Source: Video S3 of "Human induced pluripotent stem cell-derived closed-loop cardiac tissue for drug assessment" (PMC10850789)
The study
The authors plate cardiomyocytes made from human iPS cells as a ring-shaped monolayer, in an 8 mm PDMS well with a 3 mm central pillar. In some tissues a traveling wave (TW) of excitation arises by itself and circulates round the loop. Tissues with and without TW are compared.

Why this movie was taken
It shows a TW-group tissue on day 6 of culture; its partner, Video S2, shows a control tissue whose wave had been stopped with cold medium. Which of the two this file is rests on file order only. The cells are probably unmodified 253G1 cardiomyocytes. It is a single transmitted-light view with no fluorescent marker; the orange-red tint is not a reporter. The dark dots and lines are the electrodes and leads of a microelectrode array (8 × 8, 200 µm spacing according to the paper); the printed numbers look mirrored. Only part of the tissue is in view. Frame interval and total real time are not stated; no clock or scale bar.

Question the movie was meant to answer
Does the tissue move, and if so how often, how regularly and where in the field?

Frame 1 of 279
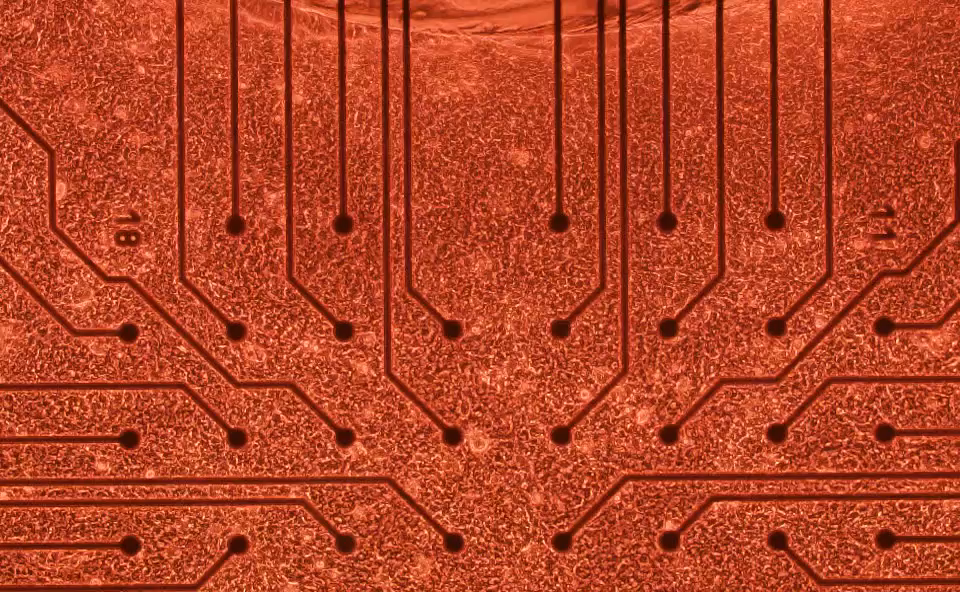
This is a confluent sheet of human iPS-cell-derived cardiomyocytes, probably part of the closed ring grown around a central pillar. The cells cover the electrodes without an obvious gap, and their refractile texture gives the unlabelled contrast. The sheet ends along a curved, fibrous-looking margin that bulges toward the cells. Taking the stated 200 µm electrode spacing as the scale, its gentle curvature roughly suits the 3 mm pillar, so this is probably the inner edge of the ring. Scattered brighter, rounded spots may be cell clumps or loosely attached cells.

In cardiomyocytes generally, an action potential opens L-type calcium channels, calcium release from the sarcoplasmic reticulum follows, and the myofilaments shorten; gap junctions pass the excitation on to neighbours. In a ring, a wave can re-enter tissue that has recovered from refractoriness and circulate without a pacemaker, at a rate set by path length and conduction speed. Such a tissue should twitch fast and regularly, whereas one without the wave should follow slower spontaneous beats.

For now, the sheet looks intact and continuous enough to conduct, but one frame cannot show whether it is contracted or relaxed, or whether a wave is present. Displacement of cells against the fixed electrodes will be the test.

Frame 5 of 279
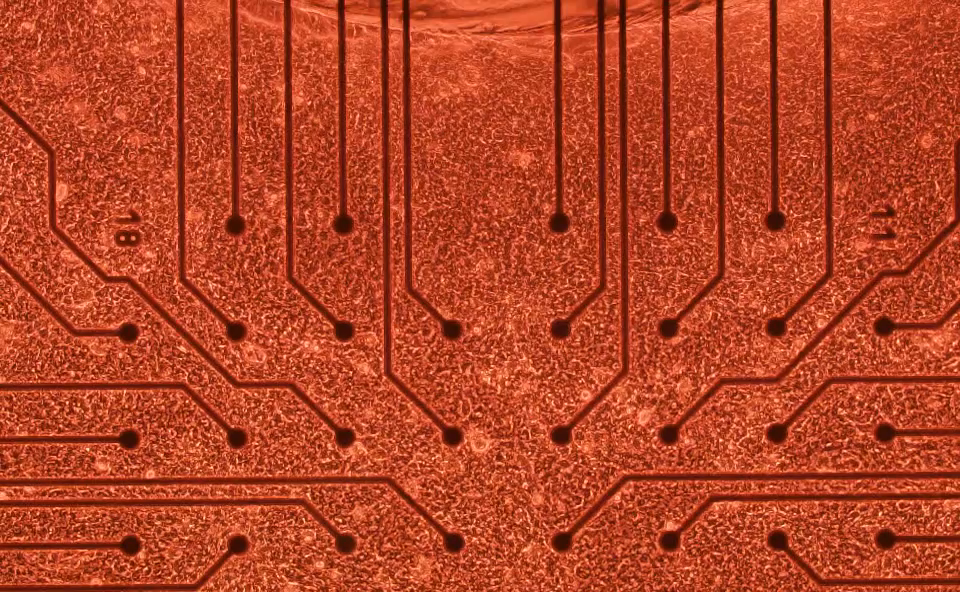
The sheet is mechanically active, and its parts are already at different points of the beat. From frame 2 to 5 the small clump between the inner margin and the first electrode row stays near its farthest point toward the side marked 11. Cells nearer the 18 side have meanwhile begun to move back by about a micrometre, while cells near the 11 side are still creeping outward by about as much. The margin and the electrodes stay fixed, so this is not stage drift.

Coupled myocytes that shorten at different times pull their neighbours back and forth in this way. A tissue activated everywhere at once would be expected to move more in step, so a staggered, travelling activation is a possibility to test.

The large step between frames 1 and 2 should not be read as a twitch. Nearly all the tissue jumps then at the same instant, by about 2 to 3 µm where motion is strongest (taking the 200 µm spacing as scale), so the recording probably skips frames there. It gives neither the speed of shortening nor the onset of a beat.

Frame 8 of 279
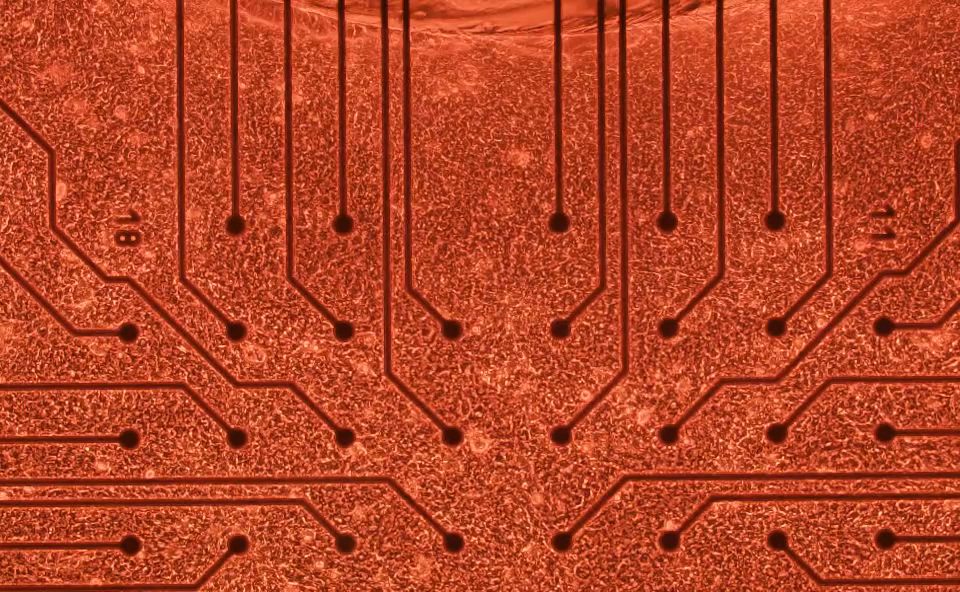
A fast contraction is probably sweeping through the sheet from the 18 side toward the 11 side. Cells on the 18 side make their quick stroke at about frames 6 to 7, and the clump near the inner margin follows mainly between frames 7 and 8, shifting some 2 µm toward side 18 and toward the margin. Cells near the 11 side have barely started by frame 8. The electrodes and the margin stay still.

The clump holds out for several frames and then covers most of this path in about one, the abrupt movement expected of shortening. In cardiomyocytes generally, calcium release switches on force quickly, whereas calcium removal lets it fall more slowly. Tissue on the 18 side that shortens first would also drag the clump toward itself, as seen. The displaced position of frames 2 to 5 was therefore more likely the lengthened one.

The order fits a wave crossing the field along the ring. Motion need not follow excitation exactly, however: in other iPS-cardiomyocyte sheets, contraction did not always start where excitation did (PMC7511828). A pacemaker beyond the 18 side would give the same order.

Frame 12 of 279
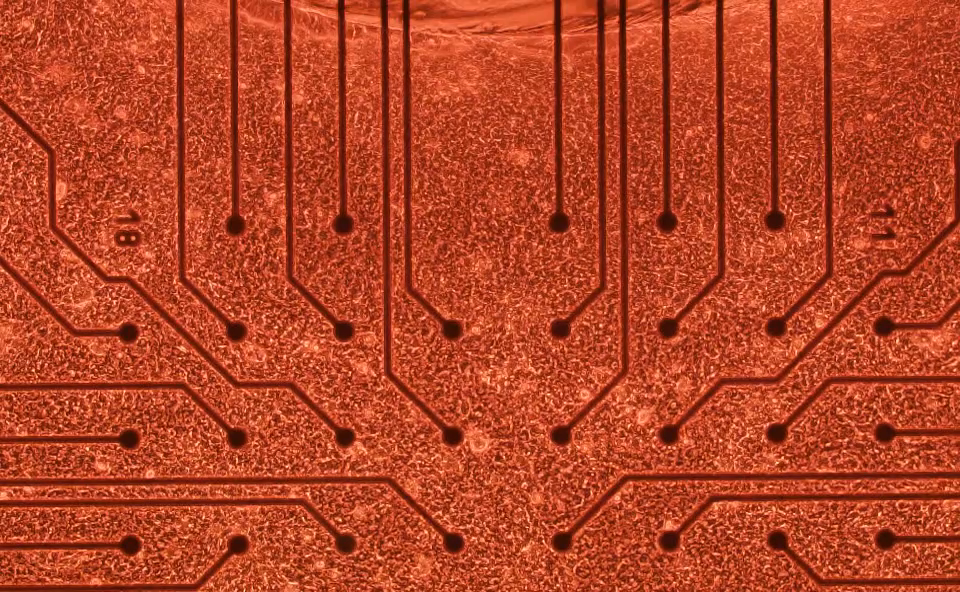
The contraction reaches the 11 side and finishes its passage across the field. Cells beside the 11 mark make their quick stroke at about frames 8 to 10, moving roughly 2 to 3 µm along the ring toward side 18. The clump near the inner margin has already completed its stroke and pauses from about frame 9 to 12. Cells on the 18 side, which moved first, are drifting outward again by frame 12.

Shortening, a brief hold and early re-lengthening are thus present in one field at the same moment, probably because each region was activated a little later than the one before it. The stroke takes about two frames longer to appear on the 11 side than on the 18 side, so it travels at roughly 0.7 mm per frame. That is a mechanical speed, and conduction speed could differ.

The order agrees with a wave passing along the ring from 18 to 11, but one passage cannot show that the same wave comes round again.

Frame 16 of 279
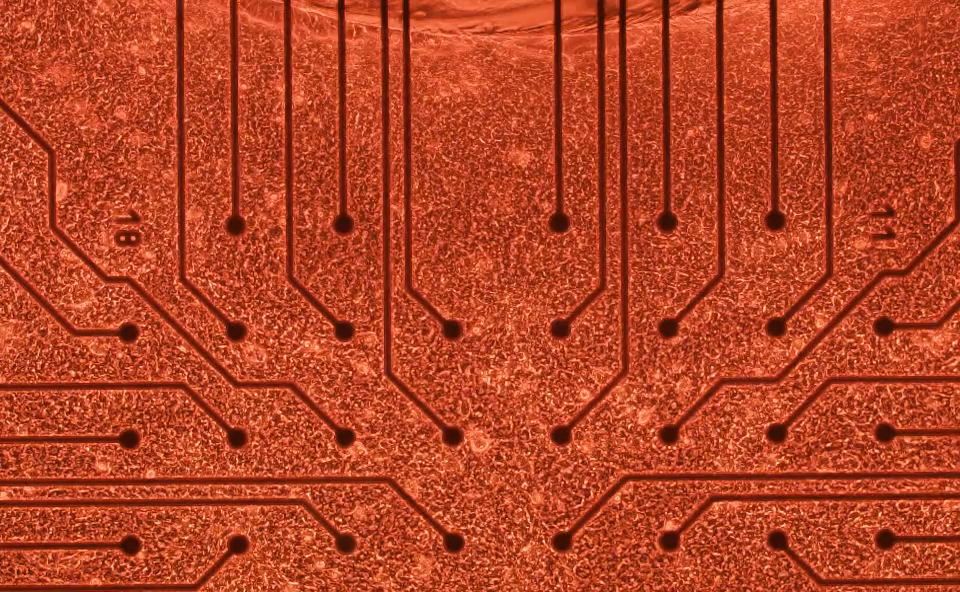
The tissue is lengthening again, slowly and everywhere, rather than resting. The clump near the inner margin drifts about 1.5 µm from frame 12 to 16, toward the 11 side and away from the margin. Cells near both the 18 and 11 marks move outward by a similar amount. Each step is a few tenths of a micrometre, far slower than the stroke that came before.

Such a gradual return fits relaxation: in cardiomyocytes generally, SERCA and the sodium-calcium exchanger remove calcium over a longer time than its release takes, and elastic recoil restores length. Cells contracting farther along the ring, out of view, could also pull this tissue toward side 11.

No motionless diastole is seen so far, only a brief turning point at the end of the stroke. Continuous movement suggests that the next beat may come soon after relaxation ends, as expected of fast activation, but a second stroke is needed to measure the interval.

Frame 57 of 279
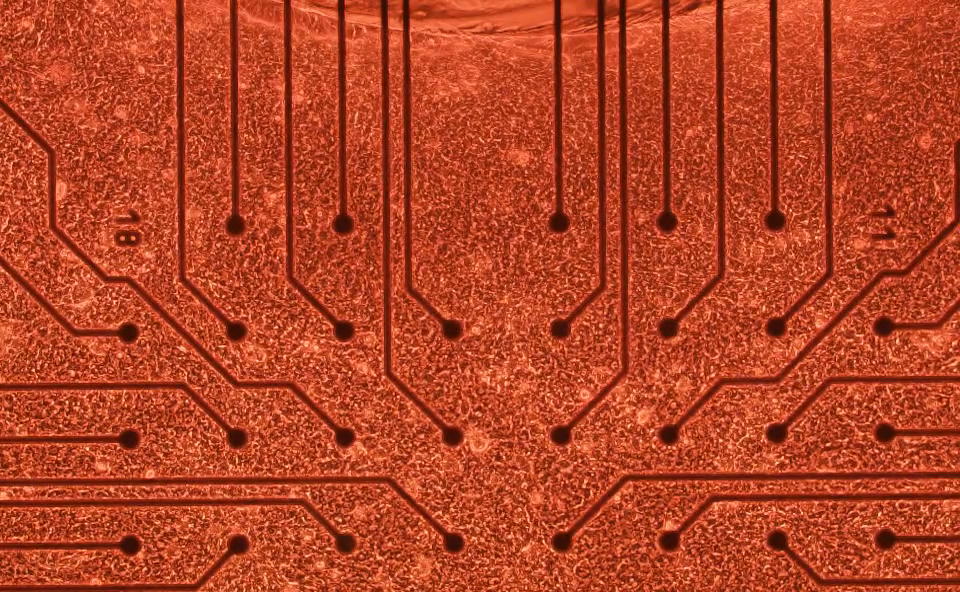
The sheet beats rapidly and regularly, completing three more contractions by frame 57. The quick strokes are centred near frames 23, 38 and 53, so with the one at frame 8 the interval is 15 frames, varying by only a few tenths of a frame. At the clump near the inner margin each cycle is alike: a slow drift over about seven frames toward the 11 side, a short hold, then a return of roughly 3 µm in two or three frames. The long rest expected of a slow spontaneous beat is absent.

Every stroke appears first on the 18 side and about two frames later on the 11 side, so the activation probably passes along the ring in a constant direction. At roughly 0.7 mm per frame, a front would travel about 10 mm in one interval, close to the 9.4 mm round a 3 mm pillar. That match is what one wave circling near the inner edge would produce. It remains indirect, because most of the loop is out of view and a regular fast pacemaker upstream would look the same here.

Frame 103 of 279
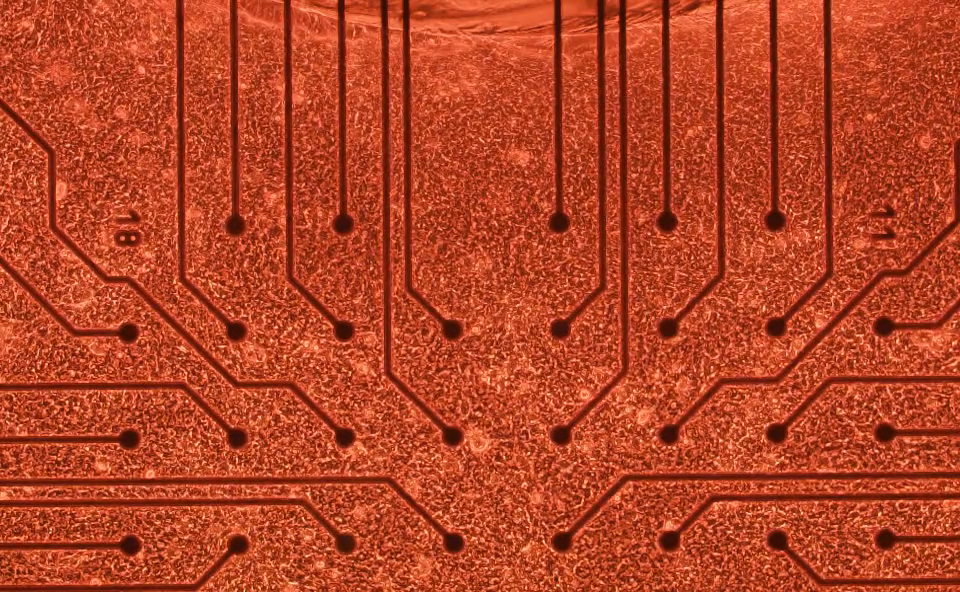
The sheet contracts three more times, near frames 68, 83 and 98, without losing rhythm or strength. The interval stays at 15 frames, the clump near the inner margin still returns about 3 µm per stroke, and the order still runs from the 18 side to the 11 side. Such constancy points to one stable source, either a wave that keeps completing the loop or a steady fast pacemaker.

In re-entry generally, the interval is the path length divided by the conduction speed, so a fixed anatomical path such as a pillar gives a fixed rhythm. The wave can persist only if each region recovers excitability before the front returns.

Frame 103 shows the tissue early in re-lengthening, about five frames after a stroke. Cells therefore sit where they did at frame 57, which came at nearly the same point of the cycle. Their return to the same layout also shows no contracture or detachment.

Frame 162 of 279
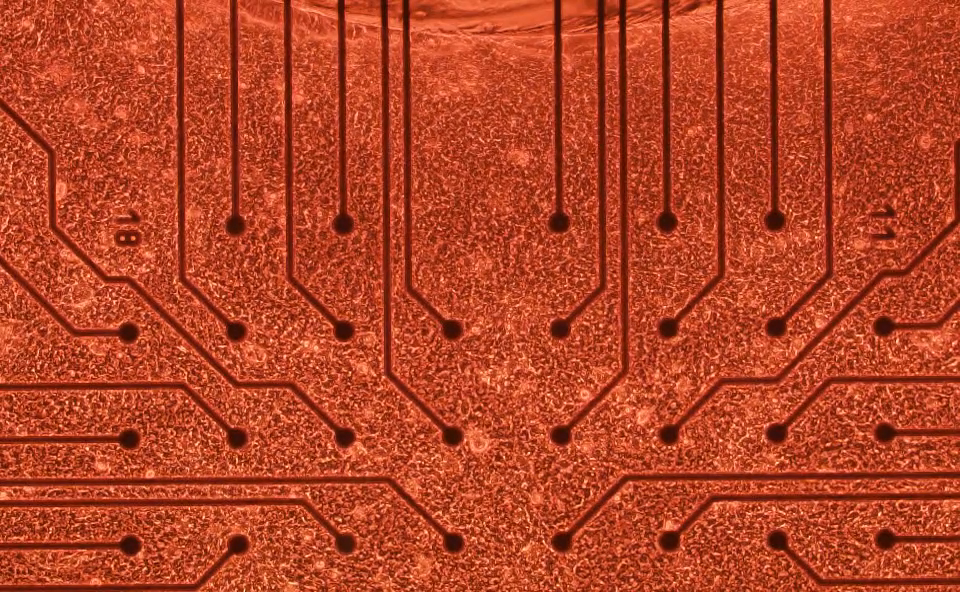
The tissue keeps its fast rhythm, with four more contractions near frames 114, 129, 144 and 159. Each stroke again crosses the field from the 18 side to the 11 side in about two frames. The clump near the inner margin and the cells beside the 11 mark repeat their excursions of about 3 µm to within some 5 to 10%.

No strong-weak alternation appears. In cardiomyocytes generally, mechanical alternans develops when the sarcoplasmic reticulum cannot recycle calcium fully between rapid beats. Its absence suggests that calcium handling keeps up with this rate, although small motion in an unlabelled view is only an indirect measure of force.

Between strokes the cells lengthen continuously and show only a brief hold, so little or no diastolic rest is left. Frame 162 falls a few frames after a stroke, with the sheet intact and the margin still anchored.

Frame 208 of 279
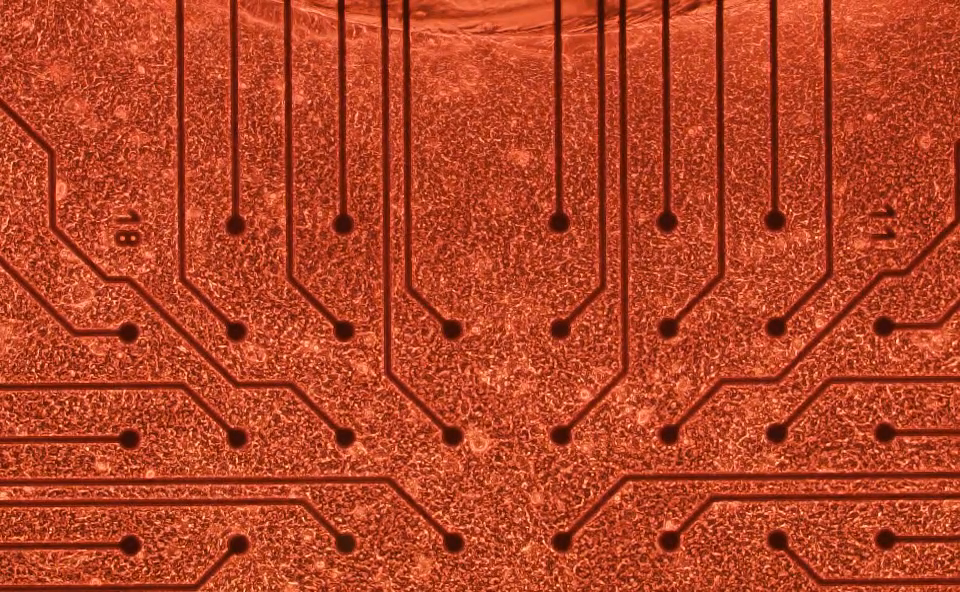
The sheet adds three contractions near frames 174, 189 and 204, with the interval still 15 frames and the order still from the 18 side to the 11 side. The activation source has therefore neither slowed nor moved to the other side.

The pull differs in direction along the ring. During each stroke, cells toward the 18 side move mainly inward, toward the margin, whereas those toward the 11 side move mainly along the ring, toward side 18. The clump between them moves both ways, and the margin hardly at all. Local differences in myocyte alignment or in anchorage could explain this, and the balance of pull among neighbours also matters, since in a confluent sheet each cell is both shortening and being stretched.

At frame 208 the tissue is just starting its slow re-lengthening. It sits where it did at frame 162 because both frames follow a stroke by three to four frames.

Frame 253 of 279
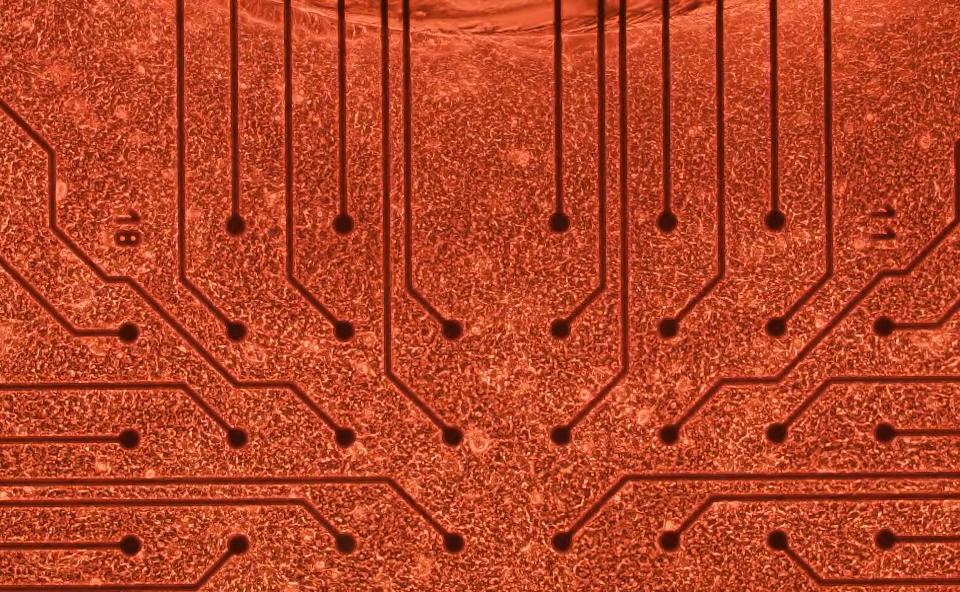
The tissue is still driven at the same fast rate, contracting near frames 219, 234 and 249. From frame 238 to 253 the clump near the inner margin goes through one whole cycle: it drifts out toward the 11 side until about frame 246, holds briefly and is drawn back by about frame 250. The 18 side again leads the 11 side by about two frames.

The sustained direction and the lack of a long rest favour a circulating wave over slow automaticity. In three-dimensional rings of the same cell type, re-entrant waves likewise left no long rest between beats; on day 6, tissues with one wave beat at about 2.4 Hz and tissues without at about 0.2 Hz (PMC7070090). This movie's frame interval is unknown; if it ran at 30 frames per second, purely a guess, 15 frames would mean about 2 Hz.

A fast pacemaker outside the field is still possible, because the front is never followed round the loop.

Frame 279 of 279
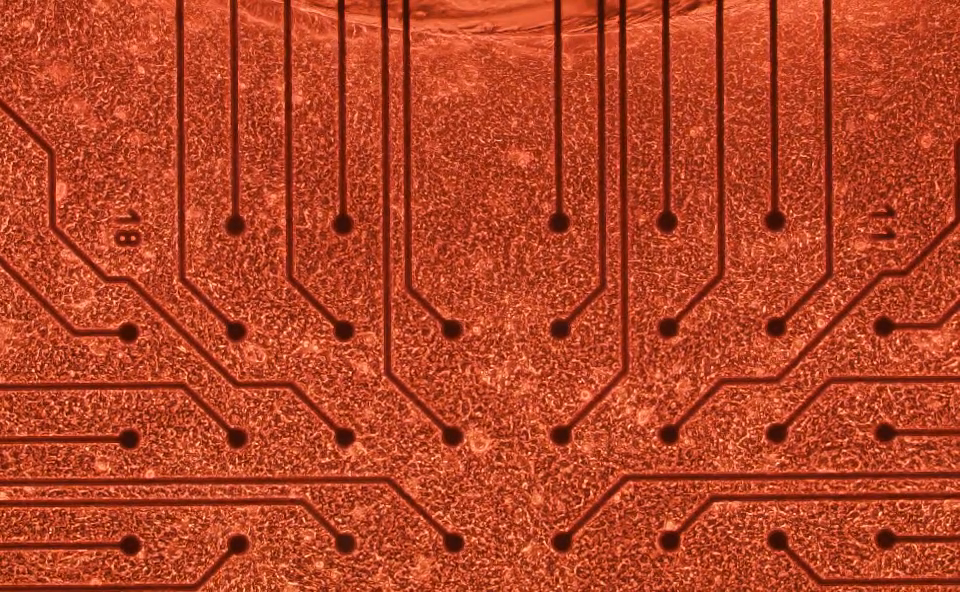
The recording ends in the middle of a beat, not at rest. One contraction passes near frame 264, the cells then lengthen slowly, and at frame 279 the next stroke is crossing the field. The clump near the inner margin is already moving back toward the 18 side, cells on the 18 side have nearly finished, and those beside the 11 mark have barely begun. This is the same order as in every earlier beat.

Over the movie the tissue completes 18 contractions about 15 frames apart, varying by about 0.2 frame, without visible weakening, detachment or contracture. Lengthening fills most of each cycle, so excitation returns with little or no rest in between.

A single wave circling the pillar explains the rate, the constancy and the direction together, and the sweep speed would carry a front about once round the inner edge per beat. That makes it the most likely source. Electrode recordings or calcium imaging of the whole ring would be needed to exclude a fast pacemaker upstream.

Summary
This is a confluent, probably closed ring of iPS-derived cardiomyocytes, seen where it borders the central pillar. In such tissue generally, gap junctions pass excitation between cells, calcium release triggers shortening, and calcium removal allows relaxation. The tissue beat throughout: 18 contractions from frame 8 to frame 264, and a nineteenth under way at frame 279. In each cycle the cells drifted slowly toward the 11 side, away from the margin or both, held briefly, and were drawn back about 2 to 3 µm in two or three frames. The fast stroke is probably shortening and the slow drift re-lengthening. Every stroke appeared first on the 18 side and about two frames later on the 11 side. The sheet returned to the same layout each cycle, without visible detachment or contracture.

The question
Largely answered. The tissue moves every 15.1 frames (variation about 0.2 frame), across the whole field except the curved margin. A compression artefact is unlikely, because the stroke crosses the field in sequence while the electrodes stay fixed. The control tissue (probably Video S2) beats about every 65 frames, contracts across its field within about one frame, and rests for about half of each cycle, so the present file is very probably the traveling-wave tissue. The two frame rates are unknown, so the rates cannot be compared in seconds. The sweep, about 0.7 mm per frame, would cover about 10 mm per beat, close to the 9.4 mm round a 3 mm pillar, as one circulating wave would. The paper's fluorescence movie of another such tissue shows one wave going round the pillar. Here most of the loop is unseen, so a fast pacemaker beyond the 18 side is not excluded. At 30 frames per second, a guess, the values would be about 120 beats per minute and 2 cm/s, near those of three-dimensional rings with one wave (PMC7070090).

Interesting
1. The wave-group tissue has almost no rest between beats, whereas the control rests long. Each new wave may arrive soon after recovery, which could load calcium handling and drive maturation. The lack of rest is clear; the consequence is a guess. Calcium imaging with a premature stimulus to measure the excitable gap would test it.

2. The fibrous-looking margin barely moves (under about 0.4 µm) while the strip of tissue just outside it is alternately stretched and compressed. The margin may contain non-myocytes or matrix anchored to the pillar, which could shape the wave's inner path. The motion is clear; the composition is a guess. Troponin, vimentin and collagen staining plus conduction mapping would test it.

3. The stroke shows no strong-weak alternation and no loss of size over 18 beats. Calcium recycling may keep up fully at this rate. I am fairly sure of the steady motion, less sure that it reports force. Calcium imaging during pacing at increasing rates, with and without SERCA inhibition, would test this reserve.

